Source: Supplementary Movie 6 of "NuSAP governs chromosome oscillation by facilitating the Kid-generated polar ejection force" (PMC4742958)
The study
The authors ask what NuSAP, a microtubule-associated protein, does in chromosome oscillation during metaphase, and whether it is linked to Kid, a chromokinesin (a motor protein that binds both microtubules and chromosomes). Most of the work is live imaging of human cells; this movie is a test with purified proteins, without cells.

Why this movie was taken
It is a microtubule gliding assay. Purified Kid is coated on the glass of a flow chamber, and rhodamine-labelled, taxol-stabilised microtubules (red) are added with ATP. Only the microtubules are shown. Two panels side by side: left, labelled MT+Kid, microtubules without NuSAP; right, labelled MT+NuSAP+Kid, microtubules incubated with 20 nM NuSAP for 5 min before entering the chamber. Spinning disc confocal, one frame every 2 s for 5 min; the clock in each panel reads min:s, 00:00 to 05:00. No scale bar is visible in the frames shown.

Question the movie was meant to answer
How do microtubules behave on a Kid-coated surface, and does the presence of NuSAP make any difference?

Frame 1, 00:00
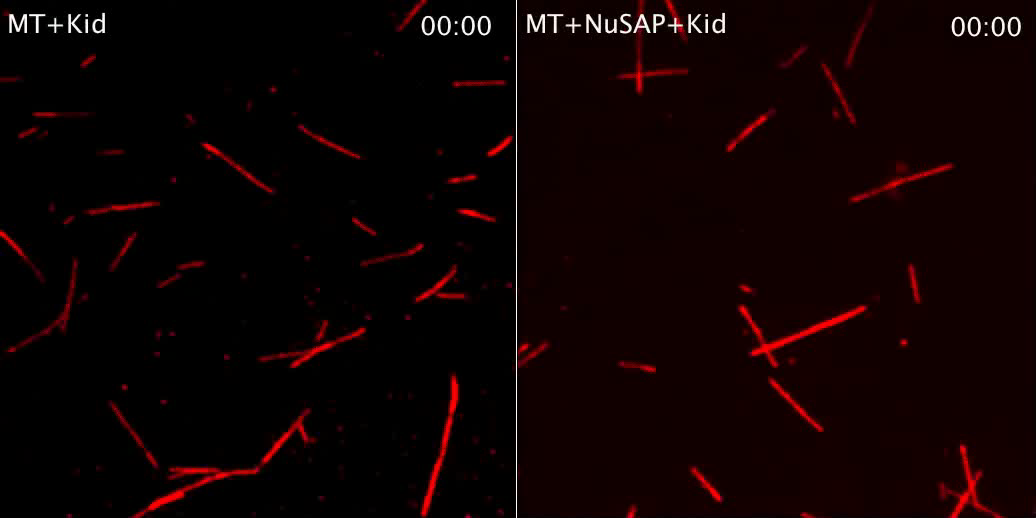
This is a motility system reduced to two or three proteins. Kid, a kinesin-10 that pushes chromosome arms away from the poles in dividing cells, is fixed to the glass, and its motor domains face up and hydrolyse ATP. Because Kid is known to step toward microtubule plus ends, an anchored layer of it should drive each filament along the glass with its minus end leading. Taxol suppresses growth and shrinkage, so displacement should report motor force rather than polymerisation. NuSAP binds the microtubule lattice and, in other work, bundles filaments. Here it could slow Kid by obstructing its track or linking filaments, help it by holding filaments near the motors, or do nothing.

At time zero, microtubules have landed in both chambers and lie in focus along most of their length, so they are probably held by Kid, though one frame cannot show whether they are moving. Without NuSAP they are more numerous, and a few are gently bent or meet end to side. With NuSAP they are fewer and mostly straight, and some cross. Brighter, thicker stretches occur in both panels and probably mark overlapping or bundled filaments, so bundling cannot yet be credited to NuSAP. The difference in number may only reflect how many filaments landed.

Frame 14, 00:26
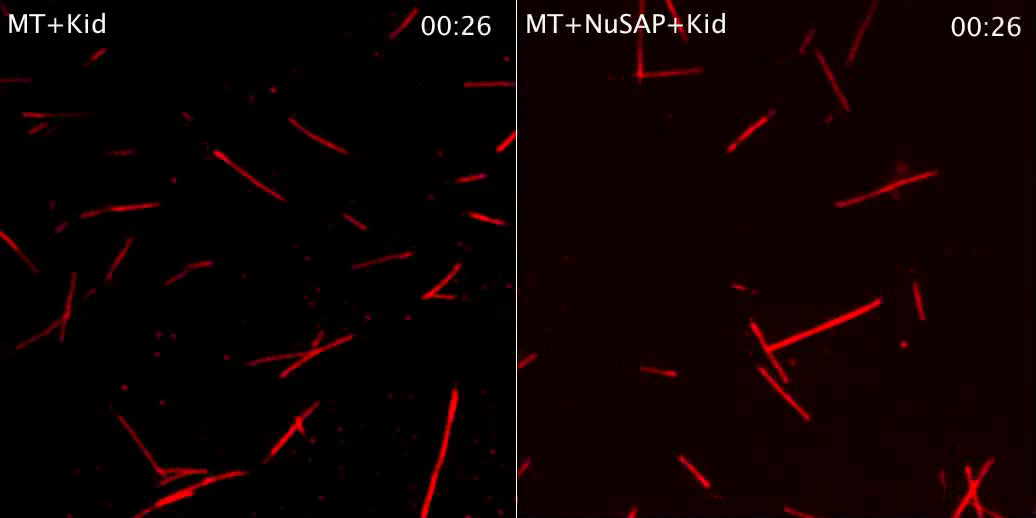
Kid is now clearly working as a motor: in both chambers most microtubules slide along their own long axes, steadily and without obvious change in length. Neighbours travel in different, even opposite, directions while small fluorescent spots stay put, which rules out flow or stage drift and fits each filament's polarity setting its path. The leading ends are presumably minus ends, though polarity is not marked.

NuSAP does not block this gliding. Many filaments with NuSAP advance somewhat farther than those without it, roughly a quarter to a half more if the panels share a scale, so NuSAP may help Kid engage or step; this is an early, small sample. One short filament in the NuSAP chamber stays in place, perhaps stuck to the glass or held by inactive motors.

Crossings do not lock filaments together: with NuSAP, the long bright microtubule slides across its neighbour until its trailing end nearly clears it. Without NuSAP, two end-to-end filaments separate, so that contact was not a stable link.

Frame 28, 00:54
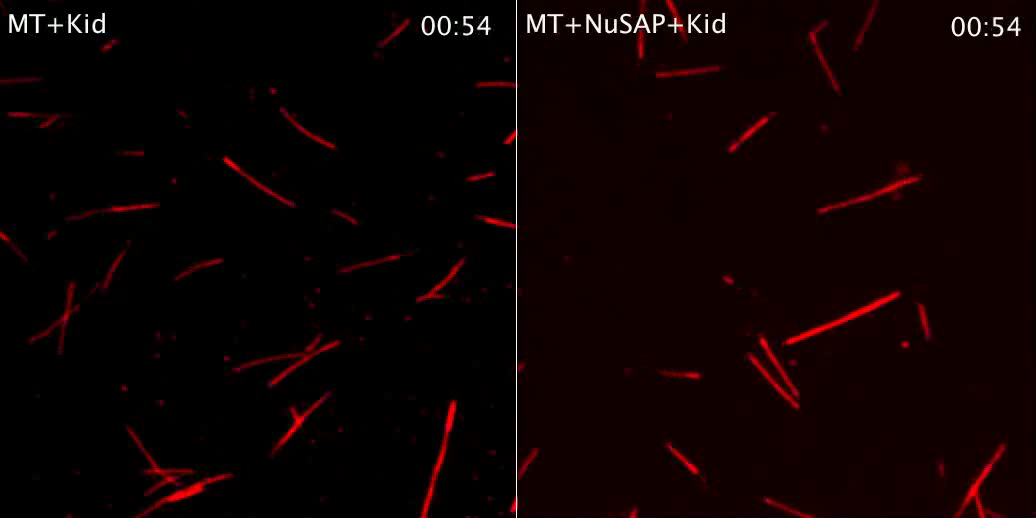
Kid keeps driving filaments at a nearly constant pace in both chambers, as expected when many motors share each microtubule and ATP is not yet limiting. Followed individually, typical filaments with NuSAP travel roughly half again as far over these 28 seconds as those without it, if the panels share a scale. Long and short NuSAP filaments both show this advantage, so the earlier difference now looks less like a chance sample. NuSAP might improve Kid's grip or stepping, but this assay cannot separate those from differences in motor density between chambers.

The long bright microtubule has now fully cleared its neighbour. Beside it, two NuSAP filaments slide in opposite directions and their ends come close, yet neither stalls or zippers, so stable cross-linking is not evident here. The stationary NuSAP filament remains stuck.

Without NuSAP, one filament seems to lengthen; with taxol present, it is probably an overlapping pair being drawn apart rather than growth.

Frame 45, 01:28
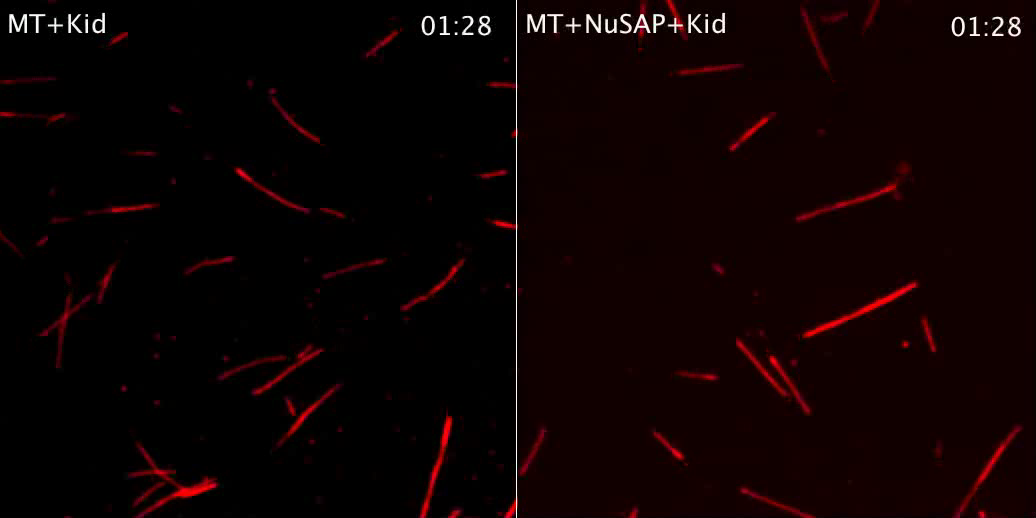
Kid keeps moving most filaments at a fairly even pace, so ATP and active motors are still not limiting. Over these 34 seconds, typical microtubules with NuSAP travel about a third farther than those without it, if the panels share a scale. One short NuSAP filament falls short for a different reason: after gliding steadily until about 01:20, it stops beside a fixed bright spot. It probably met an inactive motor or a sticky patch of glass, since its neighbours keep moving. The other stuck NuSAP filament still does not move.

The close NuSAP pair keeps sliding in opposite directions, which suggests opposite polarity, and their nearby ends pass without stalling or zippering. Any NuSAP links here are probably absent or too weak to resist Kid.

Without NuSAP, a short filament pulls free of the longer one it touched. Another short filament, which lay across a longer one, swings into line with it, so the two now look like one curved filament. Elsewhere, a faint piece slides out beyond a brighter filament whose far end stays put, supporting separation of overlapping microtubules rather than growth.

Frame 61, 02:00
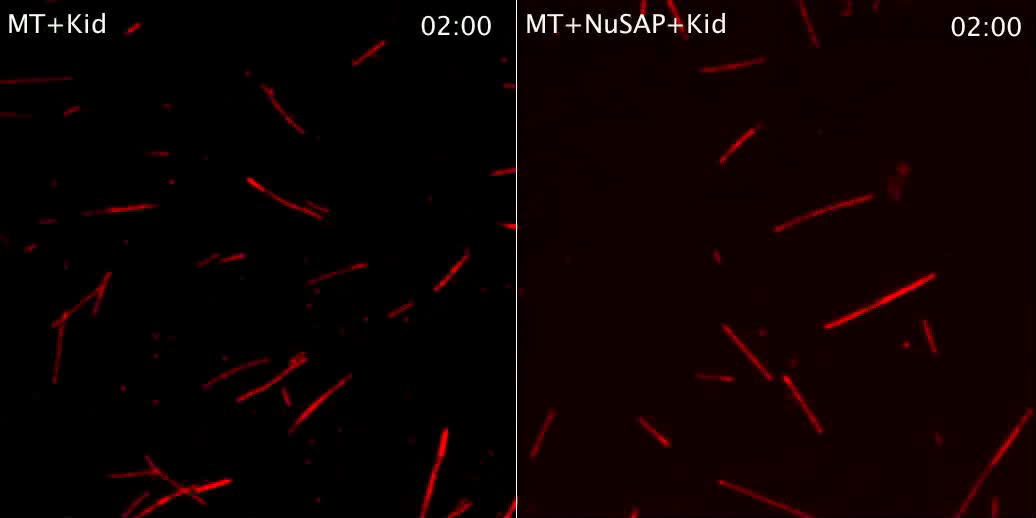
Kid still drives both sets of filaments two minutes in, so neither ATP nor motor activity is visibly failing. Typical microtubules with NuSAP travel about 40% farther than those without it, if the panels share a scale. The NuSAP filament that had been stuck since the start comes loose at about 01:30 and glides off along its own axis, so its immobility was a reversible hold rather than a dead filament. Probably the attachment broke under the pull of neighbouring motors. The short NuSAP filament that stopped earlier stays put.

The opposing NuSAP pair has now slid past each other and come apart end from end, further evidence against cross-links strong enough to resist Kid.

A very short NuSAP filament swivels as it creeps forward, covering less ground than the longer ones. It probably spans only one or a few motors, so it can pivot, whereas longer filaments held at many points stay on course.

Without NuSAP, the short and long filaments that had lined up separate, gliding in opposite directions, which fits opposite polarity. Another apparent filament resolves into two pieces moving the same way; they could be end-to-end neighbours or a broken filament. Elsewhere, a short filament slides alongside a longer one travelling the opposite way, without stopping it.

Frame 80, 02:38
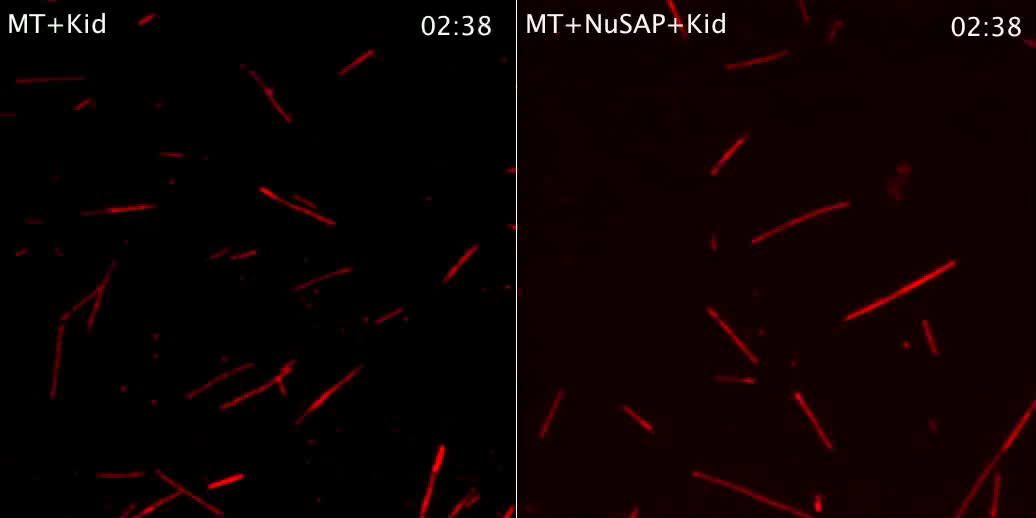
Kid keeps hauling filaments in both chambers, although those without NuSAP now cover somewhat less ground than at the start, about a fifth less in a given time. Typical microtubules with NuSAP travel roughly 60% farther than those without it, if the panels share a scale. The advantage is not universal: the NuSAP filament that broke free from its stuck position advances no faster than typical filaments without NuSAP. It is probably still held back in places by whatever pinned it, so its slowness need not reflect NuSAP. The very short NuSAP filament still creeps and swivels, consistent with few motors holding it.

Without NuSAP, one filament also stays in place while its neighbours glide, as the halted short NuSAP filament does. Immobility is therefore not specific to NuSAP and more likely reflects local sticking or inactive motors.

Also without NuSAP, a short bright microtubule slides clear of a cluster of crossing filaments, and two others there separate. Elsewhere, a short filament glides up to the side of a longer one and makes a new crossing. Separating contacts still offer Kid little resistance.

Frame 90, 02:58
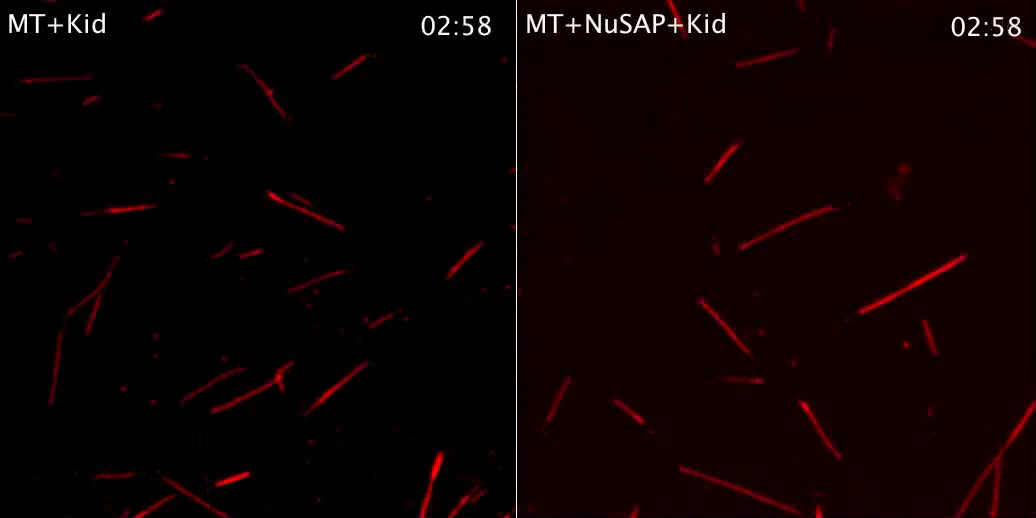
Kid keeps driving both sets of filaments nearly three minutes in. Over these 20 seconds, typical NuSAP microtubules travel roughly half again as far as those without NuSAP, if the panels share a scale. The slowest NuSAP filaments, including the one released from its stuck position, still overlap the faster ones in the other chamber. The long, curved NuSAP filament is among the fastest and slides along its bend, probably because many motors guide it along its length, whereas the very short one mainly tilts and creeps. The halted short filament stays put.

Near the edge of the NuSAP chamber, a filament entering the field glides until its leading end meets a longer microtubule; whether this contact slows it is not yet clear.

Without NuSAP, two touching filaments keep sliding in opposite directions. In the crossing cluster, one long filament slides outward past two short ones that meet at its rear, so its apparent lengthening probably reflects lost overlap rather than growth.

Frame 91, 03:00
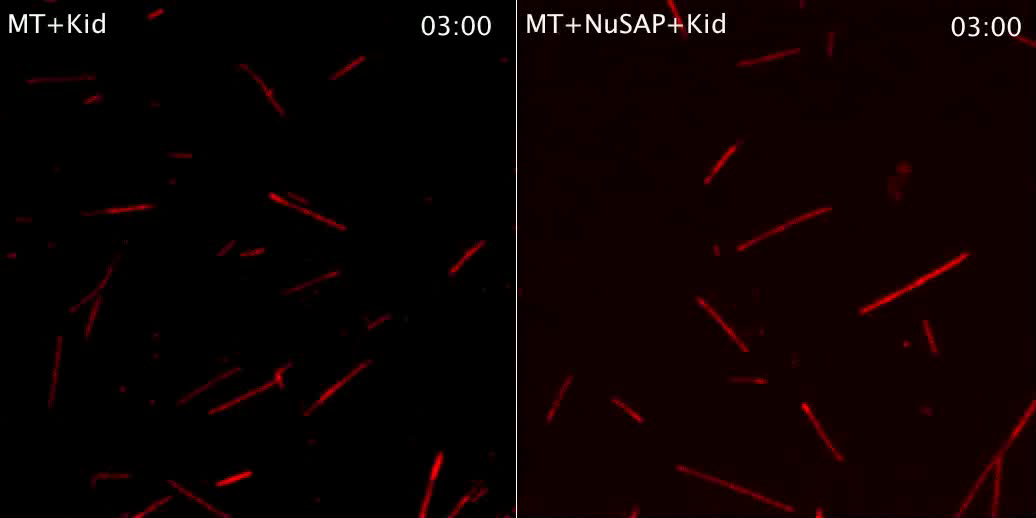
Kid carries on as before: most filaments in both chambers shift along their own axes, and no contact visibly forms or breaks. Neighbours still move in different directions, so each filament's polarity probably continues to set its path.

This step cannot test the NuSAP effect. The stored image is refreshed between these two frames, so filaments in both chambers jump forward by several times the usual two-second distance as their outlines catch up. The earlier advantage rests on the longer intervals and is neither strengthened nor overturned here. The dimming and sharpening of some filaments come with the same refresh and do not indicate depolymerisation.

Without NuSAP, the long filament in the crossing cluster edges outward while its junction stays put, still consistent with sliding rather than growth. The NuSAP filament that entered from the edge remains against the longer one; whether the contact slows it is unresolved.

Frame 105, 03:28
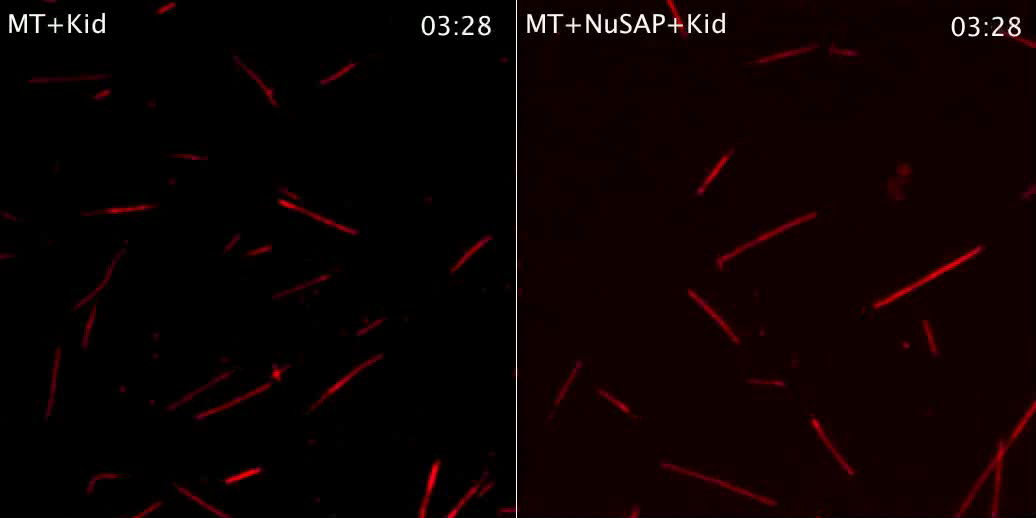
Kid keeps driving both sets of filaments. Over these 28 seconds, most mobile NuSAP microtubules travel at least half again as far as most without it, if the panels share a scale, so the advantage seen over earlier long intervals persists, with overlap between the slowest NuSAP filaments and the faster ones without it.

The clearest event is a turn: near the top of the NuSAP chamber, a short filament's leading end swings aside, the filament briefly bends into an L, and its rear follows until it lies almost perpendicular to its old course. Probably the free tip wandered before a new motor caught it, and the motors behind pushed the rest along the new path. Elsewhere, a long NuSAP filament glides up to the very short one and touches it without obvious slowing. The NuSAP filament that entered from the edge pushes its tip across the longer one, so that contact did not stop it.

Without NuSAP, the long filament in the crossing cluster has nearly cleared the short ones left behind, again favouring sliding over growth. One filament stays halted in each chamber, probably from local adhesion.

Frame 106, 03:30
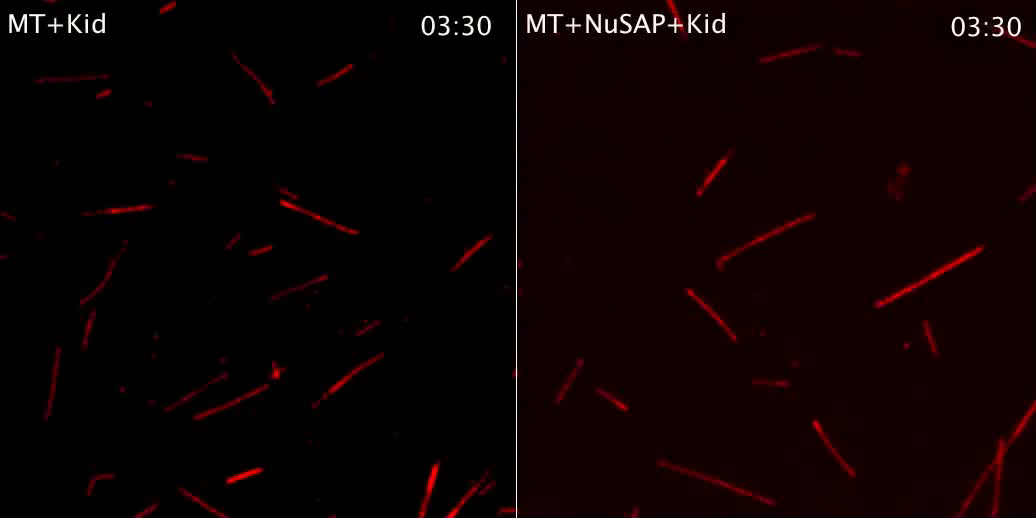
Kid goes on sliding filaments along their own axes in both chambers, with each one keeping its heading. The stored image is refreshed again at this step, so apparent positions jump forward by more than two seconds of gliding and the distances cannot be compared. The step therefore adds no real weight to the NuSAP advantage.

The long NuSAP filament that met the very short one still carries a small hook at its leading end. The hook is probably the very short filament lying against it, though a bent tip pushed by Kid against an obstacle would look similar. The long filament's trailing end moves slightly forward while the hook hardly shifts, which is too little to show that the contact slows it.

Without NuSAP, the long filament leaving the crossing cluster retreats slightly farther from the pieces left behind, still consistent with sliding apart. Fainter filament ends vanish with the image refresh and do not show shortening.

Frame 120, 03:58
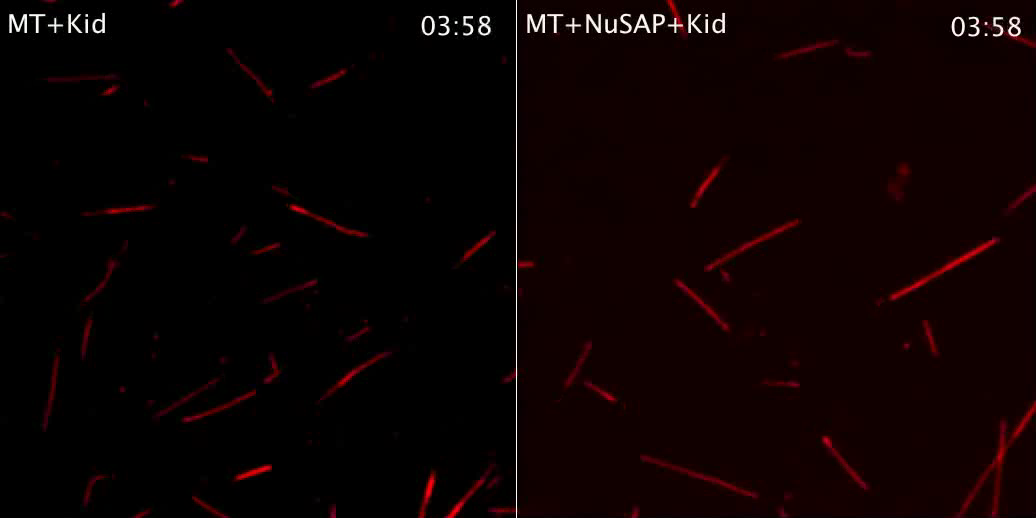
Kid keeps both sets of filaments gliding, and this interval settles the NuSAP encounter I left open. The long NuSAP filament slides past the very short one, which is left behind as a separate piece. The hook was therefore the short filament lying against the tip, not a buckled end. The long filament's trailing end advances about as far as its uncontacted neighbours, so the contact neither slowed it nor towed the short one along; any NuSAP link between them was probably absent or too weak to resist Kid. The NuSAP filament from the edge also keeps extending beyond the longer one it crosses.

Typical mobile NuSAP filaments travel roughly half again as far as those without it, if the panels share a scale. A few short NuSAP filaments match the faster ones without it. One filament remains halted in each chamber.

Without NuSAP, the compact spot left by the crossing cluster opens into an L. The L is two short filaments that had met there from different directions and are now gliding past each other, rather than one filament bending.

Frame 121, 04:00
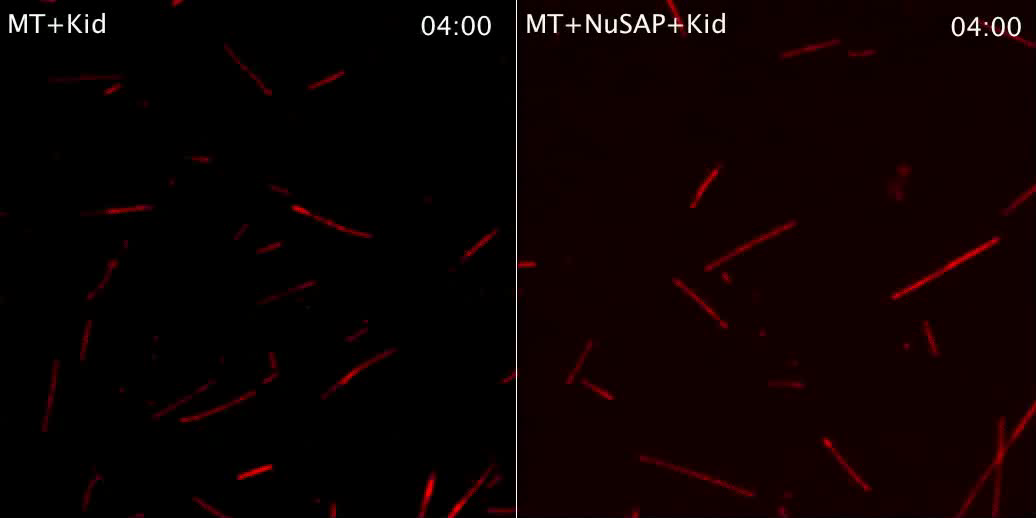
Kid keeps sliding filaments along their own axes in both chambers, and no contact clearly forms or breaks. The stored image is refreshed at this step, so outlines catch up by different amounts and the distances neither support nor weaken the advantage seen over longer intervals. The halted NuSAP filament still does not move.

Near the top of the NuSAP chamber, a short filament glides just ahead of a longer one. A small kink at its rear disappears in this step, but the kink may be a remnant of the previous image, so it is not good evidence that motors pulled the tail into line.

Without NuSAP, the L left by the crossing cluster keeps its shape, so its two short filaments still touch. Patchier, dimmer stretches along some filaments arise with the refresh and do not show breakage or depolymerisation.

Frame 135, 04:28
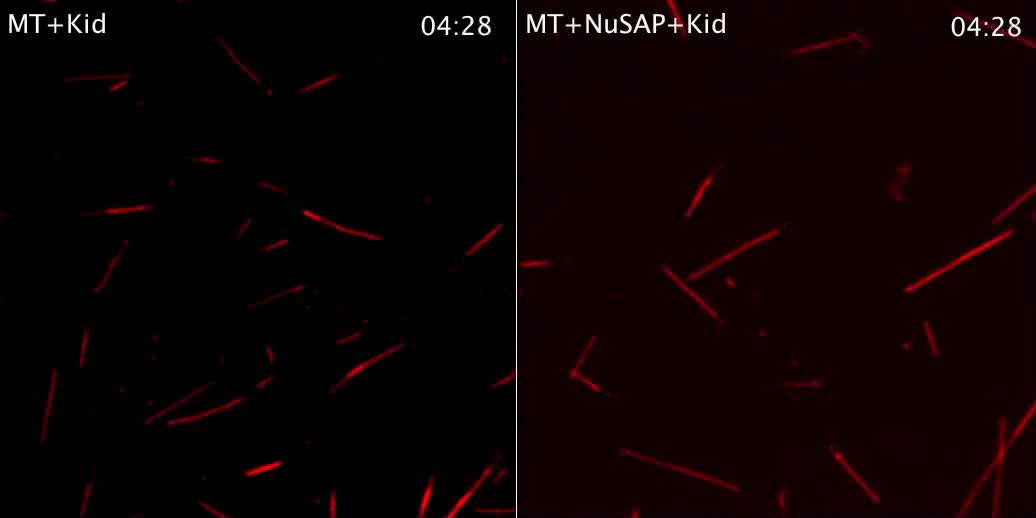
Kid keeps both sets of filaments gliding, and typical mobile NuSAP microtubules travel roughly 60% farther than typical ones without it, if the panels share a scale. A few short NuSAP filaments are slower, including the one released from its stuck position, so the ranges still overlap.

Without NuSAP, the L left by the crossing cluster opens into two short pieces with a gap between them, as expected for two filaments sliding apart.

Near the top of the NuSAP chamber, the short filament's leading end swings sideways again, and the longer one behind glides up and meets it. Probably too few motors hold the short filament's free end to keep it on course.

Elsewhere, one NuSAP filament's tip reaches the rear of another, forming a V without zippering. The one touched at its rear slows as this happens, though it had been gliding as fast as its neighbours, while the one arriving keeps its pace. Near the edge, the filament crossing the longer one almost stops. Weak NuSAP links could drag on both, but a local sticking point would look the same, and the edge filament had crossed well before it slowed. The halted filaments remain in place.

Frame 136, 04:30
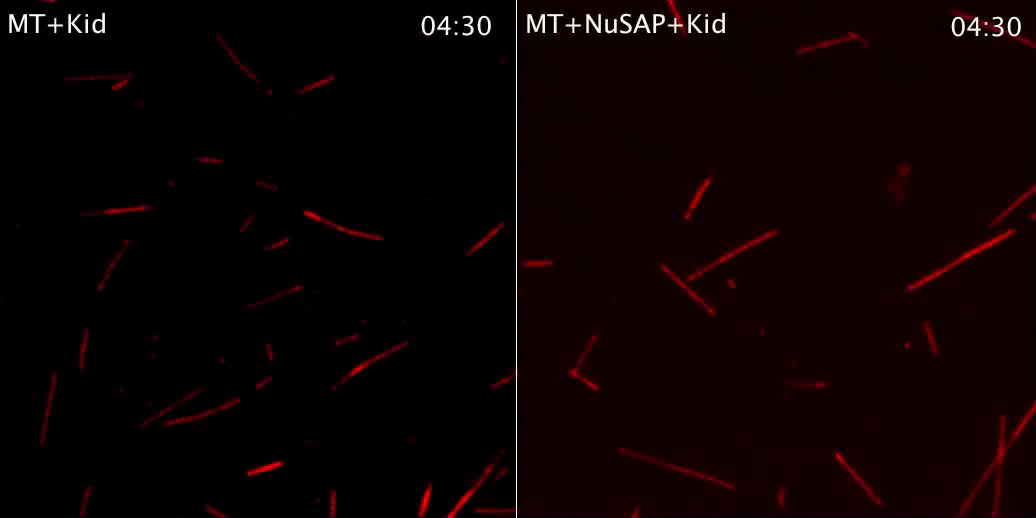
Kid keeps sliding filaments along their own axes in both chambers, each on its existing heading, and no contact clearly forms or breaks. The stored image is refreshed at this step, so filaments jump forward by more than two seconds of gliding, and the step adds nothing to the comparison of speed.

In the NuSAP chamber, a long filament edges toward the side of another that is gliding across its path. A narrow gap still separates them, so this is only a possible test of whether NuSAP links filaments or lets them pass. Near the top, the longer filament advances toward the short, curled one, which still lies bent at its tip, so it is too early to say whether the contact slows either. The V-shaped pair also keeps its form without zippering.

Without NuSAP, the two pieces left by the crossing cluster remain apart. Dimmer ends and patchy stretches arise with the refresh and do not indicate depolymerisation.

